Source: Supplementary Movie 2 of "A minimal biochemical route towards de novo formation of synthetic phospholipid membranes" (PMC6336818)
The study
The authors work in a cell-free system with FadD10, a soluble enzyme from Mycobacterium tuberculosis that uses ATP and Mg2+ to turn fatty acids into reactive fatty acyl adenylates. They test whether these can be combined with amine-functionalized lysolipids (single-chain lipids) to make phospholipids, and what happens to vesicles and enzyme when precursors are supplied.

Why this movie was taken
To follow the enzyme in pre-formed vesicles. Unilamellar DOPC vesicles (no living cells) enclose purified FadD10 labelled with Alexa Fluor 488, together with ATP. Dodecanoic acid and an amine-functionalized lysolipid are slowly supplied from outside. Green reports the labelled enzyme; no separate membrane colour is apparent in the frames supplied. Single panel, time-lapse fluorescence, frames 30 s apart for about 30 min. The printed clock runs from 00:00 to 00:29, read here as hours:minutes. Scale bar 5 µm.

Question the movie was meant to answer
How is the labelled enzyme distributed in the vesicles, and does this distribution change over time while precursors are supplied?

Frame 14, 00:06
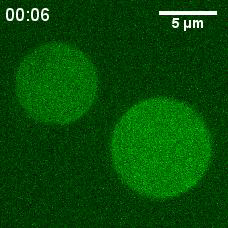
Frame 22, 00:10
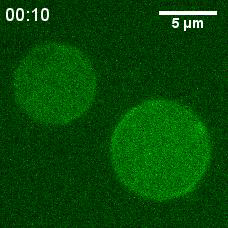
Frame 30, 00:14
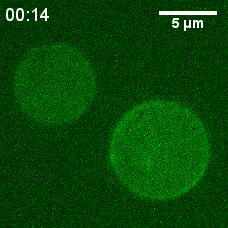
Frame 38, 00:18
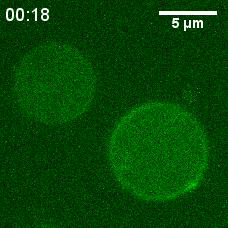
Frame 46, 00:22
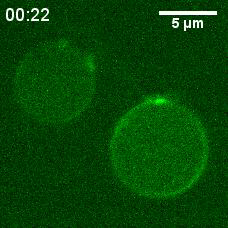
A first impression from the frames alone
Soluble FadD10 becomes partly membrane-bound after a delay of minutes, with no plateau by the end. Seen: Alexa 488-FadD10 fills the larger lumen evenly at first. A slight edge excess appears at about 00:06, is a broken line by 00:10, nearly continuous by 00:18, and a clear coat by 00:29 while the lumen keeps dimming. Known: a soluble protein crosses such a lumen in about a second, so diffusion does not set the pace. Inference: binding sites (new phospholipid, inserted fatty acid or lysolipid) accumulate slowly. If bound and free dye bleach alike, a rim of constant brightness hides a real rise in bound enzyme. An enzyme drawn to a membrane its own product is building would form a positive feedback, because activation would move to where the amine lysolipid sits. The movie does not show that causal step.

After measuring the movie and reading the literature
A soluble lipid-making enzyme gradually coats its vesicle
As lipid building blocks are fed in from outside, a glowing soluble enzyme inside a vesicle gradually collects on the membrane over half an hour; the paper already says so, and the movie proves a truly growing coat in only one of its two vesicles.

The cause cannot be tested here: nothing in the movie tells whether the enzyme binds fatty acid, lysolipid or finished phospholipid, and the lysolipid-only control lost its enzyme in 3 min.

What is seen is this. A soluble enzyme starts out evenly spread inside two vesicles. In the larger one the edge is slightly dimmer than the lumen at first, equals it by about 10 min and is 2.2 times as bright at the end. The excess over the early disc profile rises from zero to about 200 units, with similar slopes in the middle and at the end. This is a true gain: a rim of constant strength would have made the early edge 1.2 to 1.4 times the lumen, whereas 0.92 to 1.04 is observed, and the rise survives a 1-pixel error in vesicle radius.

The smaller vesicle is weaker evidence. Its rim contrast rises too, from 0.93 to 1.34, but a 1-pixel shift makes its excess flat, so a faint fixed rim uncovered by a fading lumen is not excluded; it may also level off. Thus a growing coat and 'no plateau' each hold for one of two vesicles. The 'delay' is not secure: onset lies between about 5 and 10 min depending on the test, and shifts with half a pixel. The first reader was right that a rim of steady brightness can hide a gain.

The best explanation remains recruitment by amphiphiles building up in the membrane, because the authors report none without precursors and association in 49 of 49 vesicles with them. Slow supply would set the pace, since protein crosses such a lumen in about a second (established knowledge). The authors' charge explanation is plausible and unproved. Positive feedback is open: raw excess slightly slows, while the bound fraction, assuming equal bleaching, speeds up, and plain accumulation of binding sites could do that too. Bleaching and leakage cannot be told apart in the 60-75% signal loss.

The finding is in the source: main text, Methods, Supp. Fig. 12c and the caption of this movie, with related stills in Figs. 2d and 4e. A similar feedback is proposed for yeast Faa1. What remains is small: an estimated third of the enzyme bound in one vesicle and a sixth in the other, less than 'mostly', and a few small vesicles without a clear rim in Fig. 12c. With one pair and an uncertain focal plane these are caveats.

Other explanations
(1) Unmasking of a pre-existing rim: rejected for the larger vesicle; NOT rejected for the smaller. For: raw rim pixels flat late. About 3% for the larger, about 30% for the smaller.
(2) Optical edge or refocus effect: against, early profiles superpose and the half-maximum edge moves only 0.5 px; for, frame 8-13 dip, and fitted radius falls 50 to 46 px. About 3% in the larger.
(3) Leakage and bleaching of lumen: both plausible contributors to the loss of about 60% (larger) and 75% (smaller) of total signal; no-precursor vesicles also dim. Not separable, and cannot alone give the larger vesicle's rise.
(4) Enzyme on the outer leaflet, or docking of small fluorescent vesicles: spots and a rimmed passer-by are seen; spot sectors were removed, but evenly spread outside material would not be. About 10%.
(5) Damaged labelled protein sticking under illumination: no-precursor stills argue against, light dose not stated. About 5%.
(6) Positive feedback: evidence splits. Raw excess of the larger vesicle slightly decelerates (quadratic -0.085±0.036), but the bound fraction, which corrects for equal bleaching, accelerates (+0.00019±0.00005). In the smaller, raw -0.058±0.026, fraction +0.00008±0.00007. Acceleration after correction also follows from ordinary accumulation of sites, so it is not a test. About 10%.

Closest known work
Nearest, opened: PMC6336818 (source), same event, controls and charge explanation; left over are only the kinetics of one vesicle and the two-vesicle contrast. Opened: PMC10993510, yeast Faa1, also a fatty-acid-activating enzyme, binds negatively charged liposomes and PI3P-containing GUVs, and a positive feedback in which synthesised lipids create binding sites is proposed; differs in organism, lipid charge, and fixed lipid composition. Opened by keyword: PMC13388977, no FadD10 localisation passage; PMC10415742, no FadD10 match. Not opened, abstracts only: PMC7138244, PMC7455746, PMC9515091.

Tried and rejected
First centring method, which drifted by several pixels. Free-radius ring amplitude as kinetics, since ring and radius trade off. Vesicle shrinkage of 7-8%: not upheld by the half-maximum edge. Constant-rim model: rejected in the larger, not in the smaller vesicle. My earlier statement that the rise is real in both vesicles, and that there is no sign of acceleration, is withdrawn after a check. Interior annulus null gave -1.3 (larger) and 4.8 (smaller), the latter not negligible beside a rim excess of 38. Movies 5-7 as controls: unsuitable; movies 1, 3, 4 not opened, being described as vesicle formation from precursors or Texas Red membrane channel.

